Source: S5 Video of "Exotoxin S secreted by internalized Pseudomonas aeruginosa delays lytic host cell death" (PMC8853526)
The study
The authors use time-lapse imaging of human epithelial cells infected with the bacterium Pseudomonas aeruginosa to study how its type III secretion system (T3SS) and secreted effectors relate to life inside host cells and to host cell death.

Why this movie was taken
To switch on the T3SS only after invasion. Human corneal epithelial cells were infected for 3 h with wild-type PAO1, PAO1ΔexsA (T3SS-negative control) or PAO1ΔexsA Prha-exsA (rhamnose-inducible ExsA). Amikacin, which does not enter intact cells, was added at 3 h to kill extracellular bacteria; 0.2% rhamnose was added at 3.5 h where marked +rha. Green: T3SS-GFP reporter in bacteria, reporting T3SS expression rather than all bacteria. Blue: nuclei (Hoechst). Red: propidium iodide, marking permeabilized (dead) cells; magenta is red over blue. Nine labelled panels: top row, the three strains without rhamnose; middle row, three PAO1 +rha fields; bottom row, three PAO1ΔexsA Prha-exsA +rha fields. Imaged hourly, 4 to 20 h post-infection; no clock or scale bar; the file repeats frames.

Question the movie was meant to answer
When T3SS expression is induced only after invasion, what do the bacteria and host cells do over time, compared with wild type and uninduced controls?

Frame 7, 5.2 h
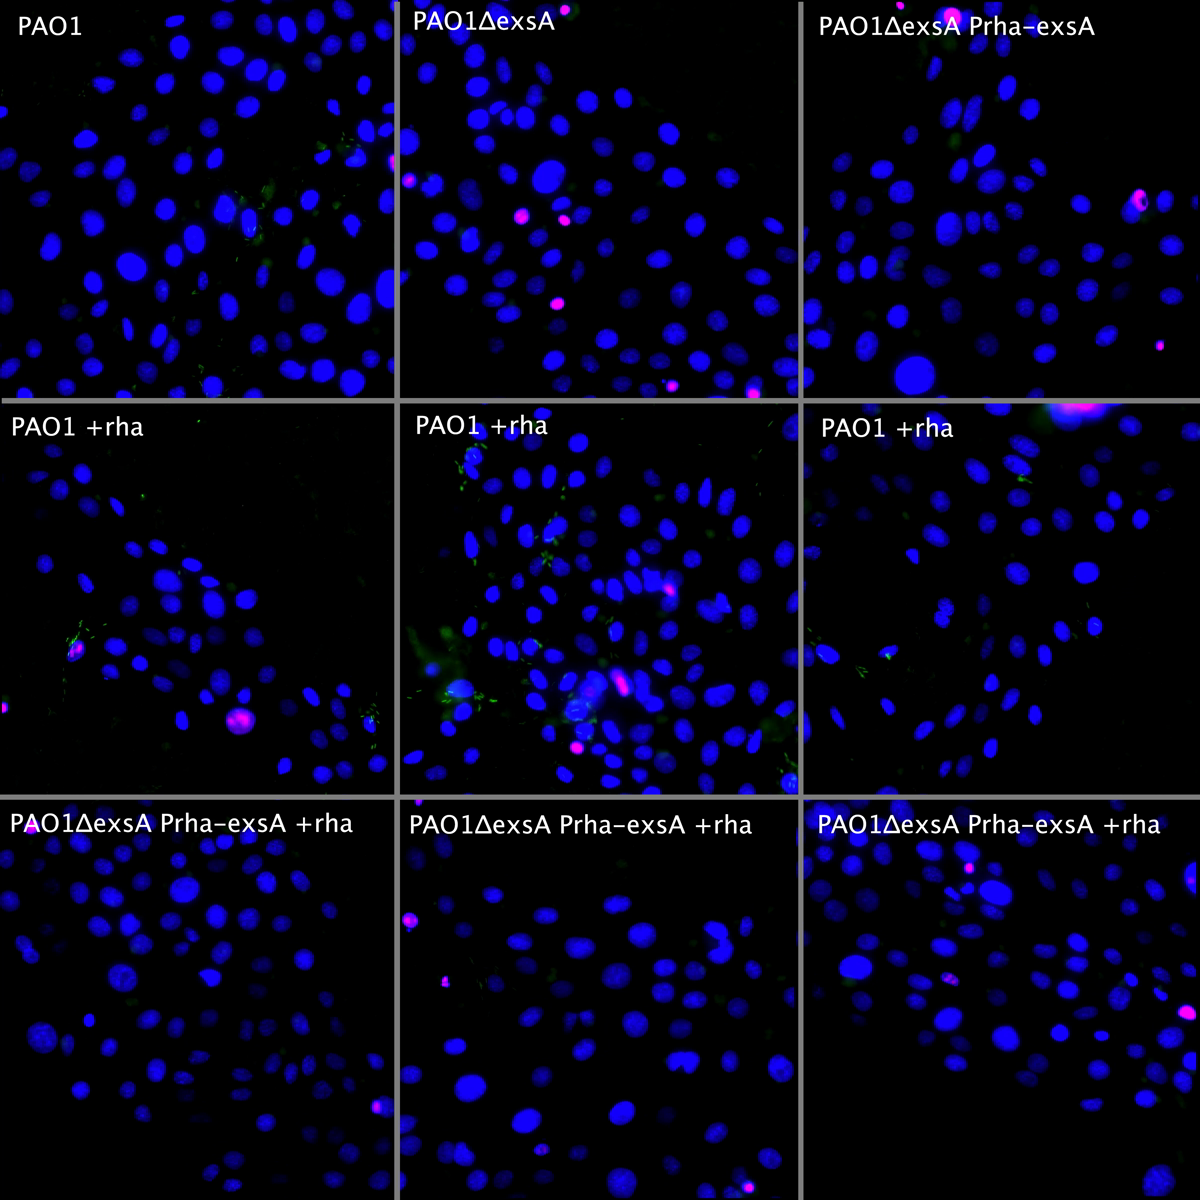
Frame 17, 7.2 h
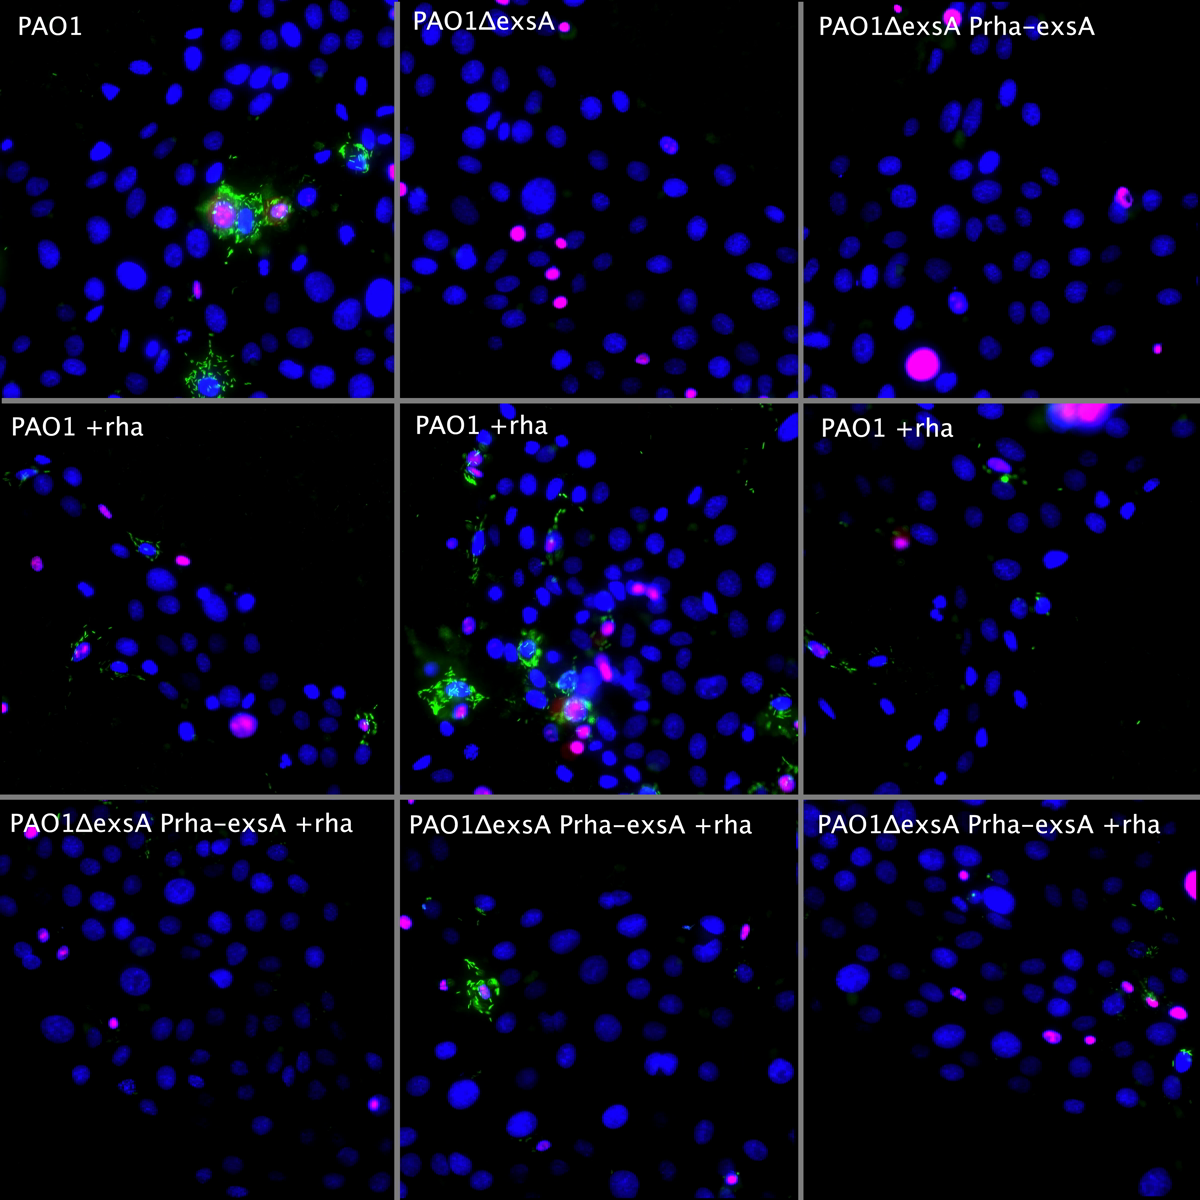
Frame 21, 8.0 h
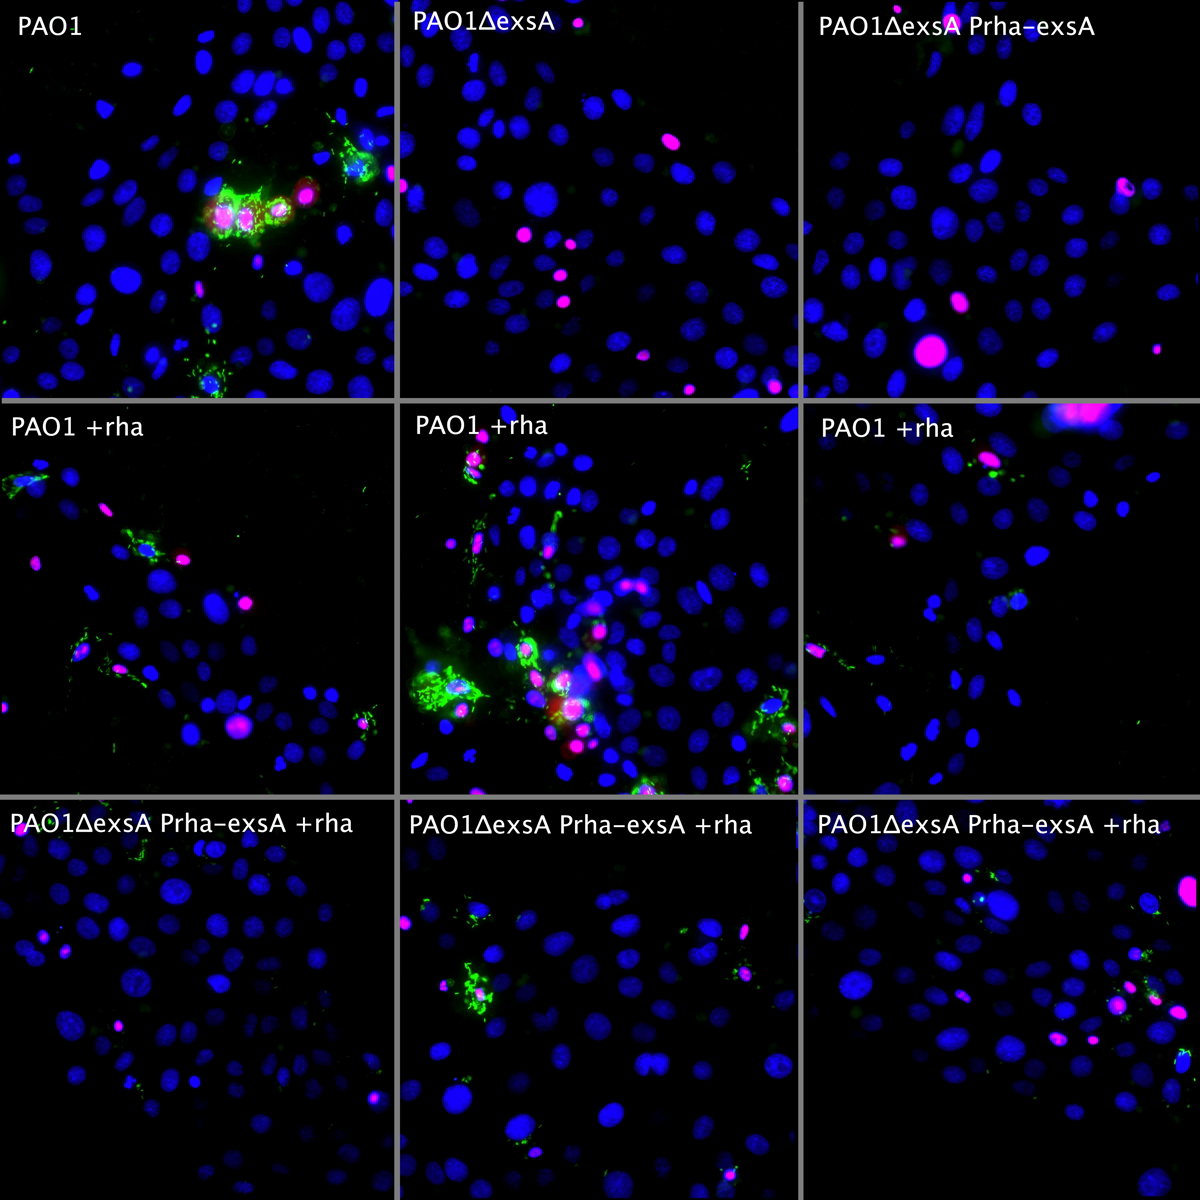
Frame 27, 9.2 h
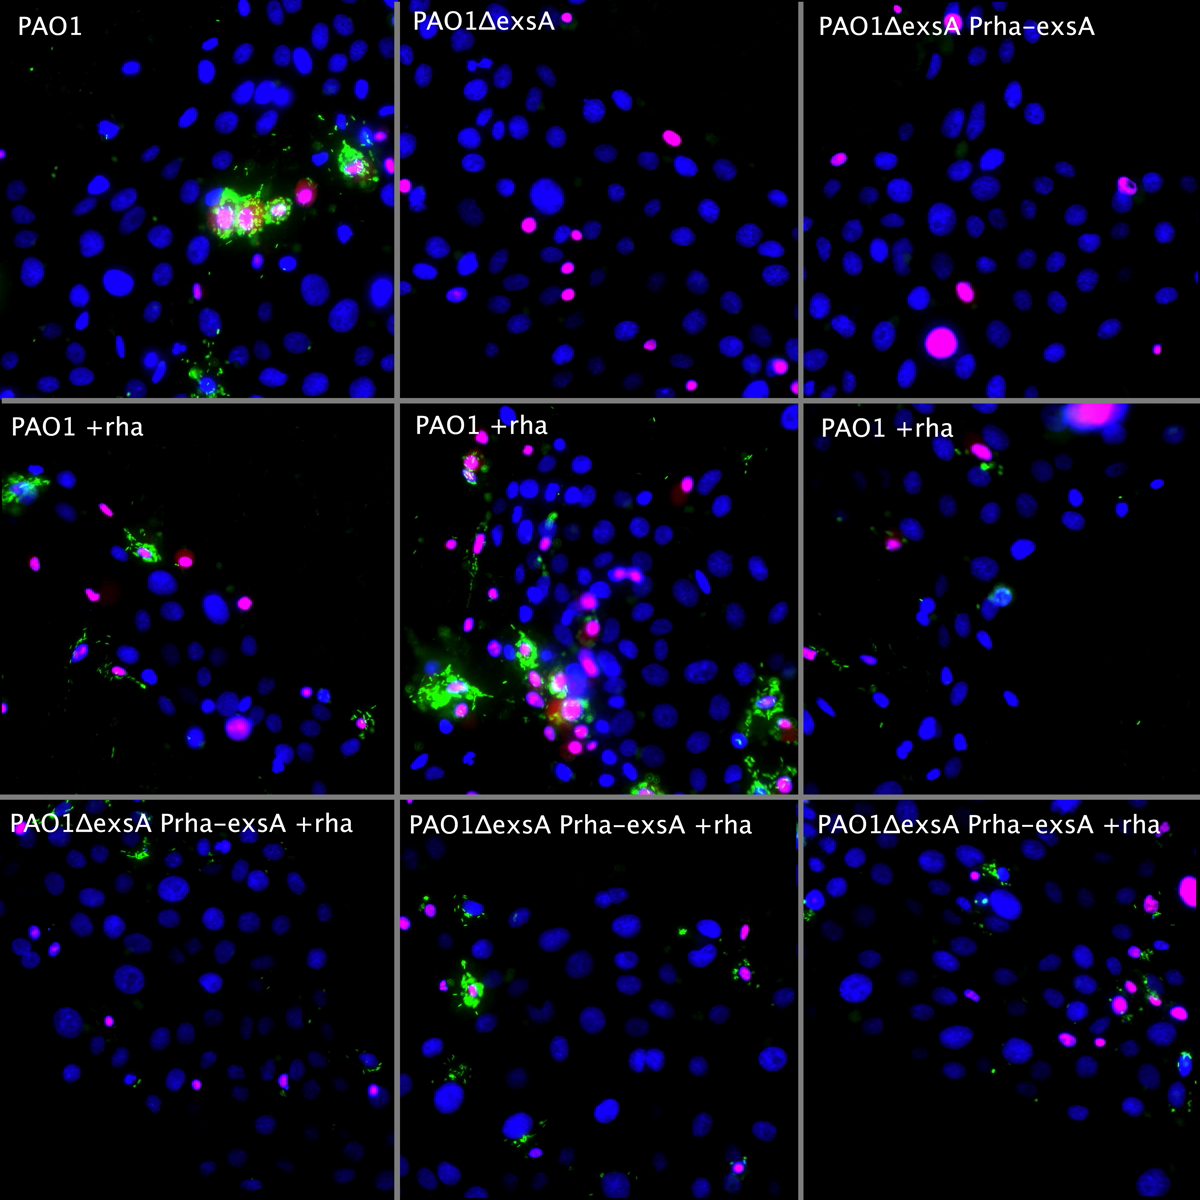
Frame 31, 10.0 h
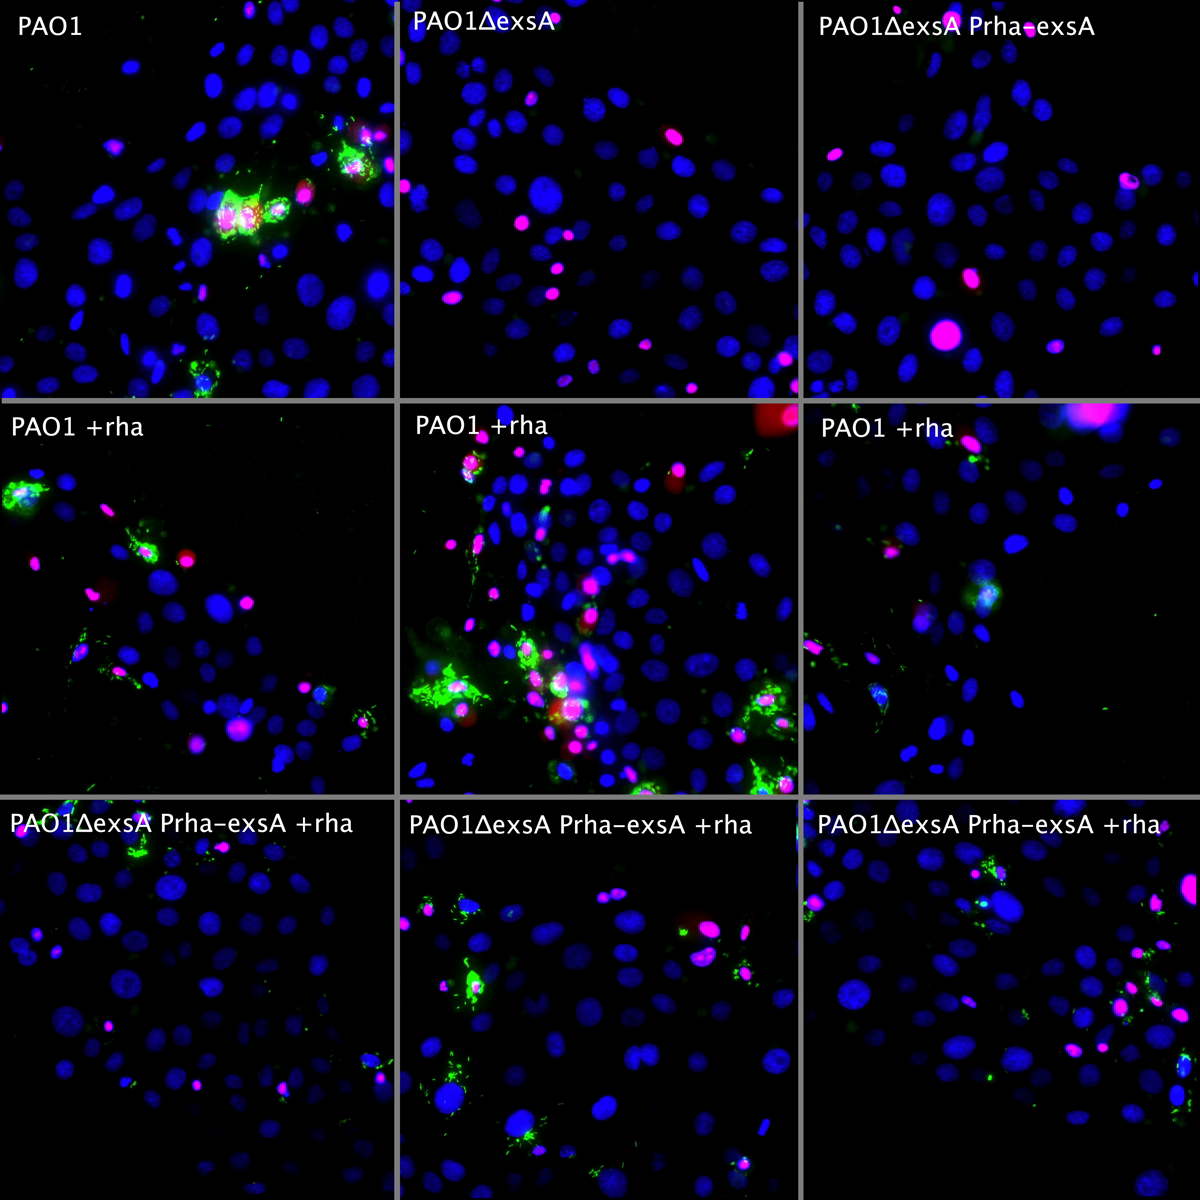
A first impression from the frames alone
The first induced host lights up as if already full of T3SS-off bacteria. Seen: this host has essentially no reporter at 5 h. At 6 h many separate rods surround an intact nucleus, by 7 h they are several times brighter and the nucleus admits propidium iodide. Other hosts in the same field show rods only from 8 to 12 h. Inference: many rods appearing together within about an hour is hard to explain by growth from one or two bacteria. It suggests a large, hidden T3SS-off population that switched on nearly together, with the sudden combined effector dose killing the host. Hosts with few founders would then light up later and tolerate their bacteria longer. Founder load at induction could therefore decide host fate.

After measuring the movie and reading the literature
First lit-up host held dim bacteria earlier
In one human cell that seemed to fill with bacteria within an hour, about five to eight dim bacteria were already visible an hour earlier, so growth from a few bacteria plus a brightening reporter can explain most of the jump, and ten followed cells gave no sign that visible bacterial number predicts when a cell dies.

Two things the claim needs could not be tested: how many T3SS-off bacteria a host held at induction, and whether they switched on together. Both need a constitutive marker and faster imaging. A third, that load predicts death, was tested on visible rods in ten hosts and came out against the claim.

The event itself is real in one host. Summed green rises from 264 at 5 h to 17,973 at 6 h and 92,002 at 7 h, and nuclear propidium from 11 to 98 between 6 and 7 h. But the host is not dark at 5 h. With gain, five to eight dim rods surround the nucleus, with none seen at 4 h. About 17 to 24 are visible at 6 h. Much of the jump is rods brightening past the display's black level.

Growth explains much, though perhaps not all, of the rest. Host A needs a doubling of 32 to 38 min. Four wild-type fields in the five-minute movie double in 33 to 84 min early, but in 45 to 75 min over the longer window, and two wild-type groups here take about 50 min. Host A is therefore at or beyond the fast edge, and a stricter threshold makes it look faster still, 3 to 17 rods. Some bacteria probably crossed the visibility limit during that hour. One to four founders suffice if growth was continuous; about five to ten if bacteria waited without growing, as unchanged ΔexsA counts in Fig 2C suggest. Neither requires a host already full, but unlit bacteria remain uncounted.

Founder load as the decider of host fate finds no support in these ten hosts. Rods at 7 h against propidium time give Spearman -0.25, p = 0.49, and 0.04 without host A. Two hosts with one to four rods died by 9 h, while host E reached about thirty and stayed propidium-negative to 20 h. Host A, the fullest at 7 h, did die first, and one crowded host that died by 6 h was left out, so a moderate effect could be missed. The cause of host A's death is untested; the paper's finding that ExoS delays death and later evidence that T3SS-null bacteria kill these cells argue against assuming an effector dose.

The source paper reports the main biology: after rhamnose, bacteria become T3SS-positive, replicate and spread (Fig 9). Later papers document hidden T3SS-off bacteria, one with the needed dual reporter. What is left is one fast-filling host, compatible with a few founders or several.

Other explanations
1. Large hidden T3SS-off load (15 or more) switching on nearly together: about 10%. For: scattered rods, a rise faster than wild type, strong dependence of the 5 h count on threshold. Against: 5-8 rods at 5 h predict 12-28 at 6 h for doublings of 33-50 min. A load that never lit up is invisible here. A modest load of 5-10 is about 35% and lies inside the best explanation.
2. Founder load decides when the host dies: about 10%. Tested on a proxy (reporter-on rods), n = 10 hosts. For: host A, fullest at 7 h, is first to die, and the sign is as predicted. Against: rods at 7 h versus propidium time, Spearman -0.25, p = 0.49; without A 0.04, p = 0.91; counts at 6 and 8 h, onset and first count also give p > 0.38. B and L (1-4 rods before death) die by 9 h and D (8 rods) at 8 h, whereas C (10 at 8 h) and E (up to 31) show no propidium by 20 h. Ten hosts could miss a moderate effect.
3. A sudden combined effector dose kills host A: about 15%; untested, as dose is not measured. Against: the paper finds ExoS delays death and effector-null bacteria kill faster; T3SS-null bacteria also kill corneal cells.
4. Artefact of focus, gain or repeats: under 5% for the whole event. Nearby debris stays similar. Hoechst looks dimmer from 4 to 5 h, so rods at 4 h could be missed.

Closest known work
Nearest: PMC8853526 (source, opened): same movie, induced bacteria turn T3SS-positive and replicate. What is left is only the per-host count, which shows no relation to death time.
PMC13390426 (opened, passages): constitutive-plus-exoS dual reporter in the same corneal cell line; T3SS-on by 4.5 h and T3SS-off bacteria sometimes in the same cell. It has the needed marker, but natural switching.
PMC9765609 (opened, passages): T3SS-off and ΔexsA bacteria persist in vacuoles; no synchronous switch-on or load-dependent death in the passages read.
PMC10597407 (opened, passages): vacuolar ΔexsA bacteria kill corneal cells, with a caspase-4 contribution; mutants, not switching.
PMC5930308 (opened, passages): T3SS bistability; very few reporter-negative populations in HeLa cells.
PMC8297530 (cautions on rhamnose and arabinose vectors): not available. PMC5097160 (cytosolic Salmonella growth and host death): search listing only.

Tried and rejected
Checked repeats, saturation and background, compression stripes and detector threshold. Used wild-type groups and S3 as positive controls. In uninduced ΔexsA and Prha-exsA panels, green area does not grow (29 to 2 and 128 to 73 pixels) and no growing rods are seen at 5-9 h.
Limits: the 10 hosts were chosen by eye from the middle (7) and right (3) induced fields; the left field was segmented but not followed. H was dead from 4 h; J was a dense propidium-positive cluster at 6 h and was left out, although, as a crowded early death, it could have favoured the claim. C, E and K were coded as alive at 20 h, but K's red drifts to 54 (G was called dead at 59); F was coded 20 h at red 44. Some later counts include neighbours; B and I were read from crops. Tests of censored, tied values at n = 10 are weak.

